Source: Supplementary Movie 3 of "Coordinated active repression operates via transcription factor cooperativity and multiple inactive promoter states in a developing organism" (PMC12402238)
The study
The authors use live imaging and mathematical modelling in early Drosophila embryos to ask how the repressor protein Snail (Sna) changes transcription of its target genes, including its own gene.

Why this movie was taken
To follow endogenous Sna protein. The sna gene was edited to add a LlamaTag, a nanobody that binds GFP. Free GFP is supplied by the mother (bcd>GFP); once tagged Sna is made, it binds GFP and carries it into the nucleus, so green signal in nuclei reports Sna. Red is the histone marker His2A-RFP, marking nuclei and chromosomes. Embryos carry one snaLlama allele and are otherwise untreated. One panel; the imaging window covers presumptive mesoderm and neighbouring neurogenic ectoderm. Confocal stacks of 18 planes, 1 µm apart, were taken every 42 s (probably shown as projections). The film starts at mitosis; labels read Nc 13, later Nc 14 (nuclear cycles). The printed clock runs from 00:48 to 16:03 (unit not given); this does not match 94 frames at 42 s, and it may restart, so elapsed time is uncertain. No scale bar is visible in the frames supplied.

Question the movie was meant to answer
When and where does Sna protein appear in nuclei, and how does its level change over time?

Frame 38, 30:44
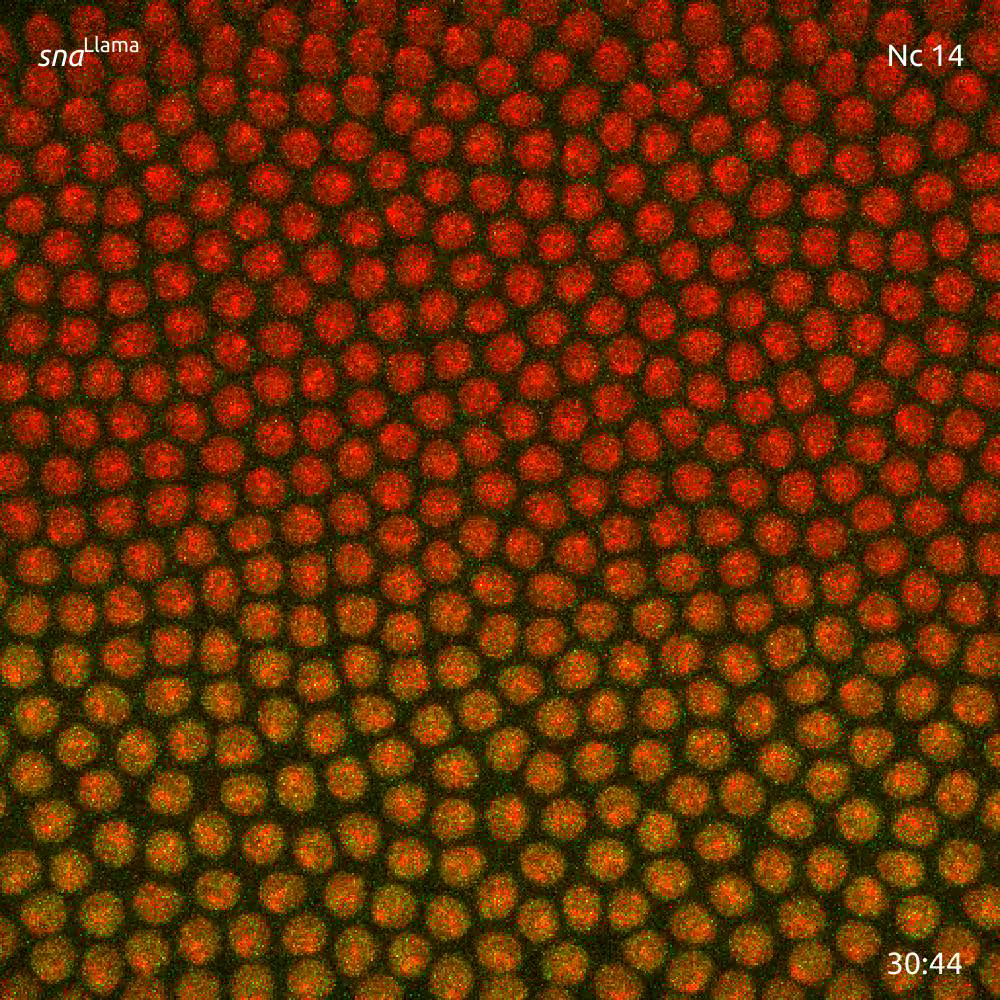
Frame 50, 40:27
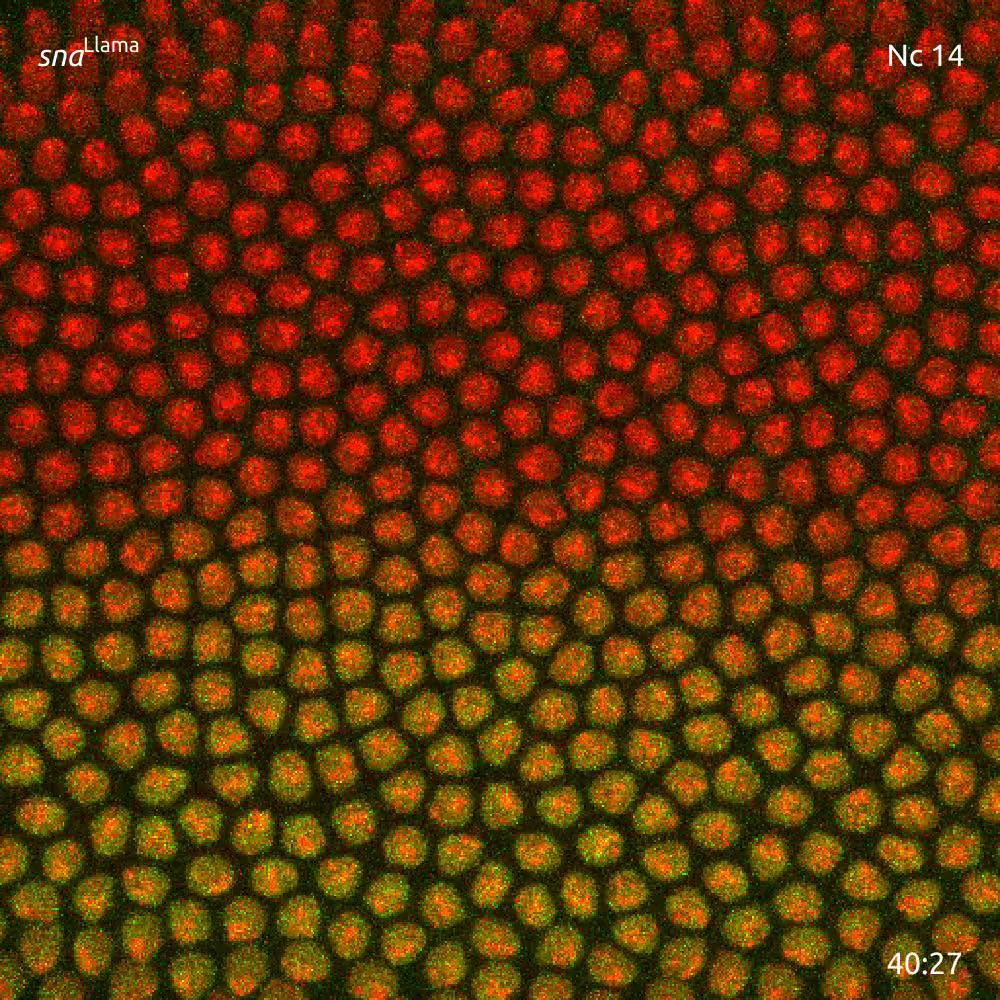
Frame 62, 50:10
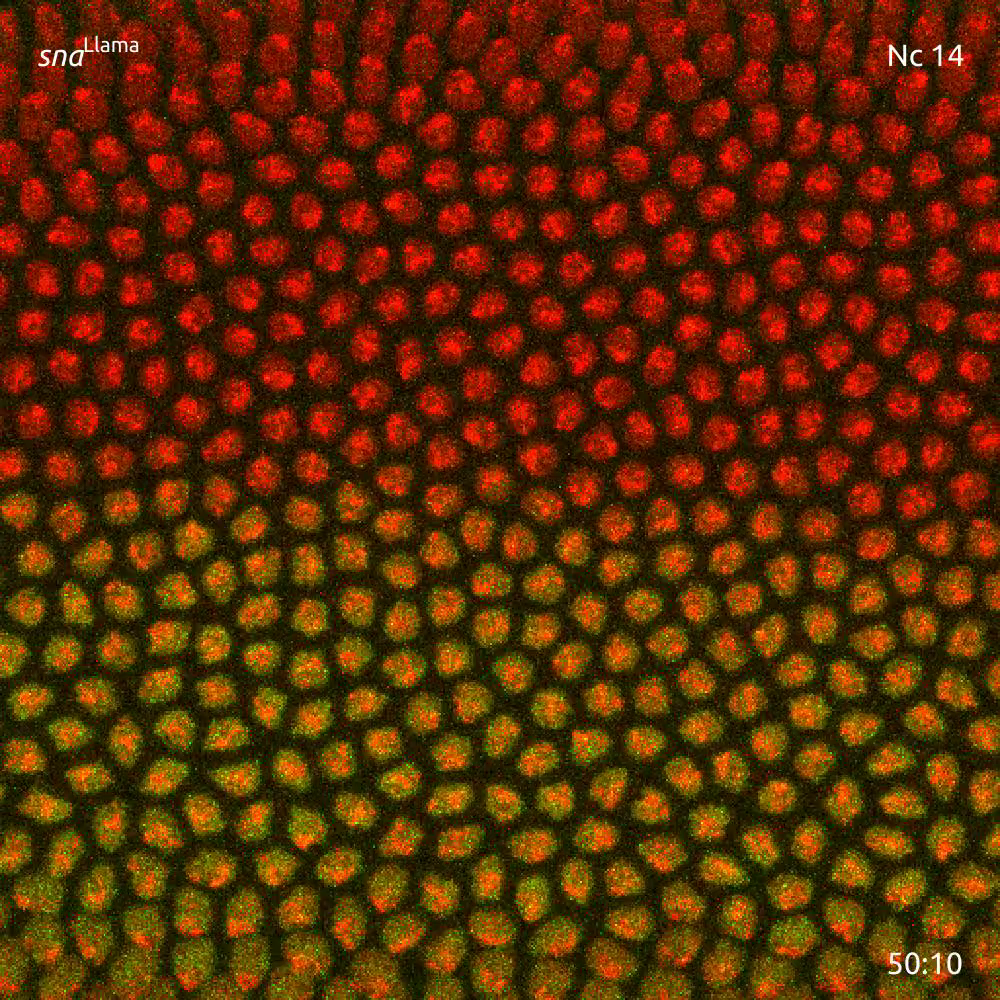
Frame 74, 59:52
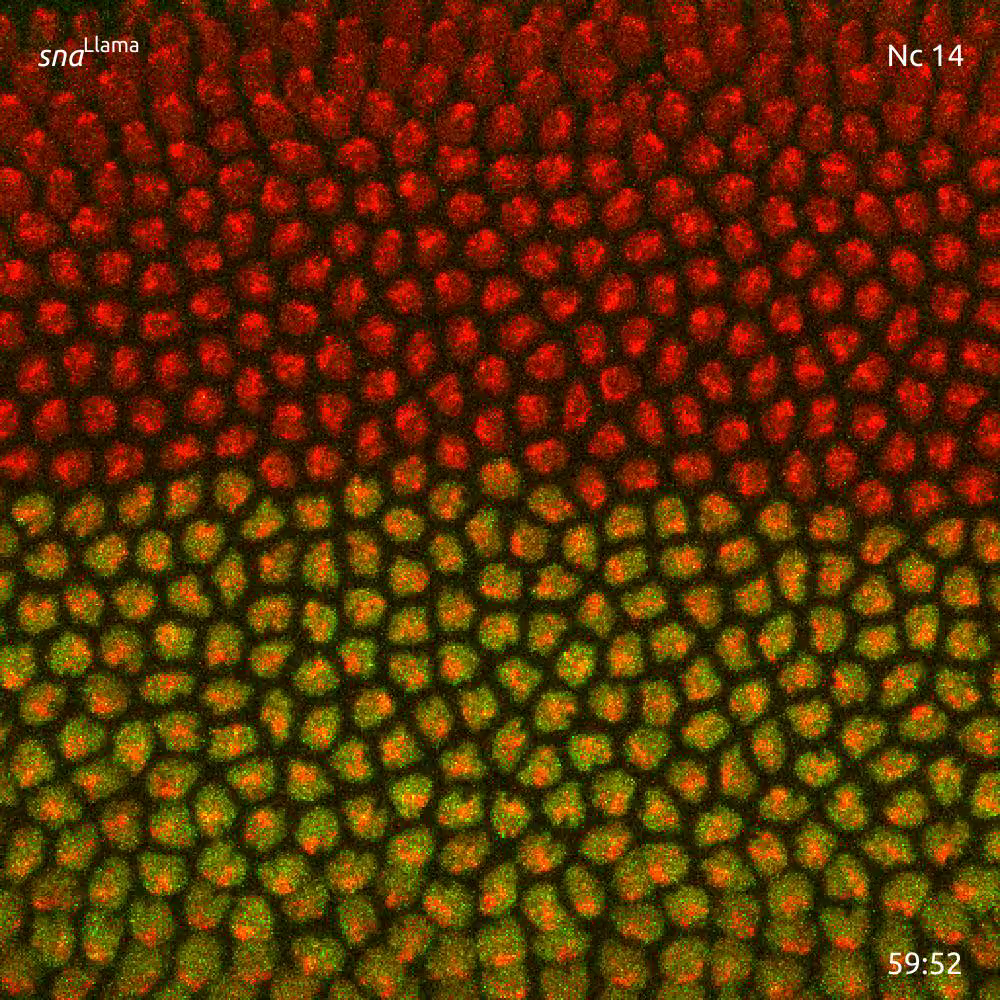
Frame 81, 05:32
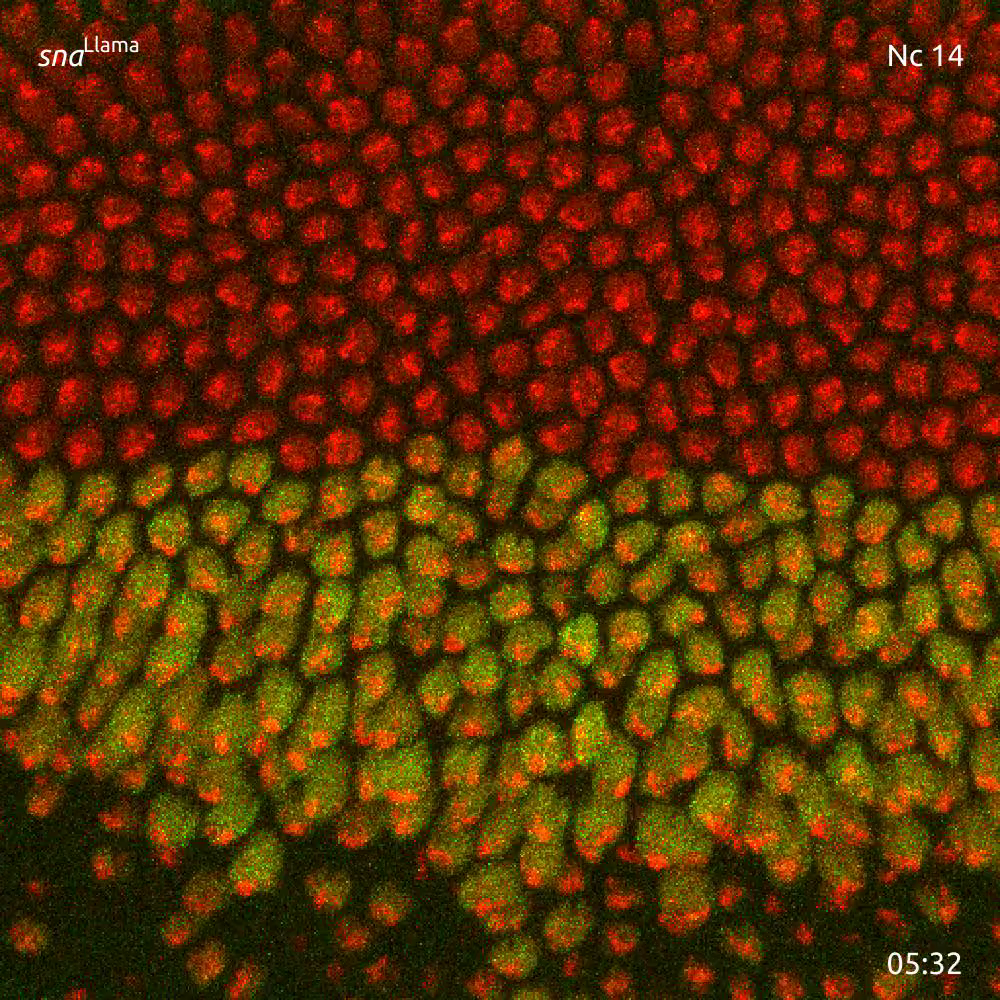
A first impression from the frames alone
Border rows diverge, and the first ectodermal row gains then loses Sna. Seen: the transition spans about five rows at 30:44. Outer mesoderm nuclei then climb through intermediate GFP almost in place. The adjoining ectodermal row gains a little GFP, peaks near 50:10-53:24, then loses about a third by 59:52, while ectoderm farther out does not change. Known: a single row beside the mesoderm becomes sim-expressing mesectoderm, and Sna represses sim in mesoderm. Inference: the transient row may be future mesectoderm, so low Sna might delay or gate sim until it decays. The fall also gives a rough look at Sna clearance where synthesis has stopped. A final sharp step alone would not show that one row reverses.

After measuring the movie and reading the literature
Cells bordering fly mesoderm briefly carry Snail
In one fly embryo, 16 of 18 tracked nuclei in the row just outside the future mesoderm slowly gained a little of the mesoderm protein Snail and then lost about half of it around the start of folding, while the neighbouring mesoderm row, which began with only about twice as much, kept rising.

Three tests that matter could not be run: a second embryo, a marker of mesectoderm, and a control for synthesis or bleaching. What follows is one embryo.

The edge of the mesoderm in the early fly embryo is drawn by Snail, which represses neighbouring fates. The first reader thought the nuclei just outside that edge gain a little Snail and then lose it. Tracking supports this. I followed 351 of 429 nuclei from frame 74 back to frame 38 or earlier and assigned rows by contact. Above distant ectoderm, the first ectodermal row goes from 8.7 grey levels to 14.1, then 10.5 by frame 74 and 6.4 by frame 79. Sixteen of 18 nuclei both rise and fall by frame 79; by frame 74 only 13 of 18 do. A nineteenth kept rising. The outermost mesoderm row, about twofold higher early on, rises in 19 of 19.

The row was first chosen partly by its late dimness, so I chose again using frames 58-62 alone: 18 of 19 then fall. Blur fails too: mesoderm-facing and far sides are equally bright at the peak, with a modest difference only at frames 73-75. Nucleus-minus-cytoplasm and green/red signals reverse, while red falls alike in all rows. Against the reader, the second row is not constant: it hardly rises but declines late in 20 of 21 nuclei. Nuclear volume, bleaching and free-GFP supply remain possible contributors.

The likely explanation is ordinary: a graded border sharpens as marginal cells stop net accumulation and clear the protein. The apparent half-life is 7-8 minutes, fitted to a small signal. That synthesis stops is inferred; the snail transcription movie does not resolve these rows.

The fate idea fares less well. By position the row should be mesectoderm. Published Notch-dependent transcription starts there 30-35 minutes into cycle 14 and fills the stripe by 35-40. Snail here peaks at about 29-37 minutes, so those genes should start near peak Snail rather than after its loss. The sog movie showed no dip in bordering rows, but weakly.

The source paper averages mesoderm against ectoderm, marks a strip at the border, and plots only 30 minutes; the antibody panel I opened shows no clear border. The nearest paper opened, PMC8543148, times Notch output but not Snail. The classic 1991 boundary paper could not be read. What is added is a single-row reversal in tracked living nuclei. Tagged Snail with a sim reporter, in several embryos, would show whether it matters.

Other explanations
1. Optical spillover from bright neighbours (3%): predicts row +1 following row -1 and brighter mesoderm-facing sides. Row -1 rises from 44 to 73 while row +1 falls; near and far thirds are equal at the peak. Against me: at frames 73-75 the near third is brighter (11.4 against 9.1), so a little spillover then is possible; it would hide the fall rather than make it.
2. Depth, narrowing or laser change (10% for the fall): red falls equally in all rows and green/red still reverses. Row +1 area shrinks (943 to 842 px, frames 62-80), which should not halve mean intensity. Volume dilution is not measurable in a projection.
3. Photobleaching or limited free GFP (15% as a contributor): far-ectoderm interstitial green drifts from 22.4 to 20.7 over an unknown offset, and row +2 also declines late (20 of 21), as bleaching or clearance of a weak signal would both give. The turn near frame 66 is not what steady bleaching alone predicts, but bleaching could act once synthesis stops.
4. Circular row choice or tracking swaps (2%): rejected by selection at frames 58-62 (18 of 19 rise, 18 of 19 fall). One stray row -3 nucleus in the frame-60 contact set shows rare labelling errors.
5. Bistable switch between the rows: not demonstrated. Only 2 nuclei of each row overlapped in level at frames 42-46 before ending near 15 and 57-61.

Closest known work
NEAREST OPENED: PMC8543148 (passages read): live Notch-dependent m5/m8 transcription in the mesectoderm from 30-35 min nc14. Same position and stage; no Sna protein trace in what I read. Left as new: rise and fall of tagged Sna in 16 of 18 tracked nuclei of the row touching mesoderm, in one embryo.
PMC12402238 (source; passages, Fig. 3, Supplementary Fig. 2): same movie, tissue averages only.
PMC6706658 (keyword passages): live sim and m5/m8 enhancers; Sna only as motifs and citations.
PMC12135202 (passages): sna mRNA width 16-20 nuclei and sim repression in enhancer mutants; no per-row protein timing seen.
PMC10629816 (passages): distal-enhancer site mutants make the sna reporter border less sharp; mRNA, no reversing row seen.
PMC11993255 (passages): optogenetic Dorsal with sna/sog MS2; no Sna row trace.
Kosman et al. 1991 (Science), on establishing this boundary, is cited by several of these but was not available; that early Sna has a graded edge which sharpens is recalled, not checked. It could contain this finding in fixed tissue.

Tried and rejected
- snaMS2 movie: spots fall nearly to zero across the window by about file frame 613 and the lateral edge is near the top of the field. Edge rows could not be separated, so whether sna transcription stops in row +1 and persists in row -1 is untested.
- sogMS2 movie: sog repression spreads laterally over nc14, as expected from late Sna gain in the outer rows. No dip and recovery of sog appeared in bordering rows, which does not support an effect of transient Sna; but bins held 4-29 nuclei, tracking was coarse and the border was defined by sog itself, so it is weak evidence.
- Bistability by matched level: too few nuclei.
- The claim that farther ectoderm does not change: row +2 declines late in 20 of 21.
- Fall by a third at frame 74: measured about a quarter, in 13 of 18 nuclei.
- Movies 4-7 (sna distal-enhancer reporters) not opened: no protein signal.

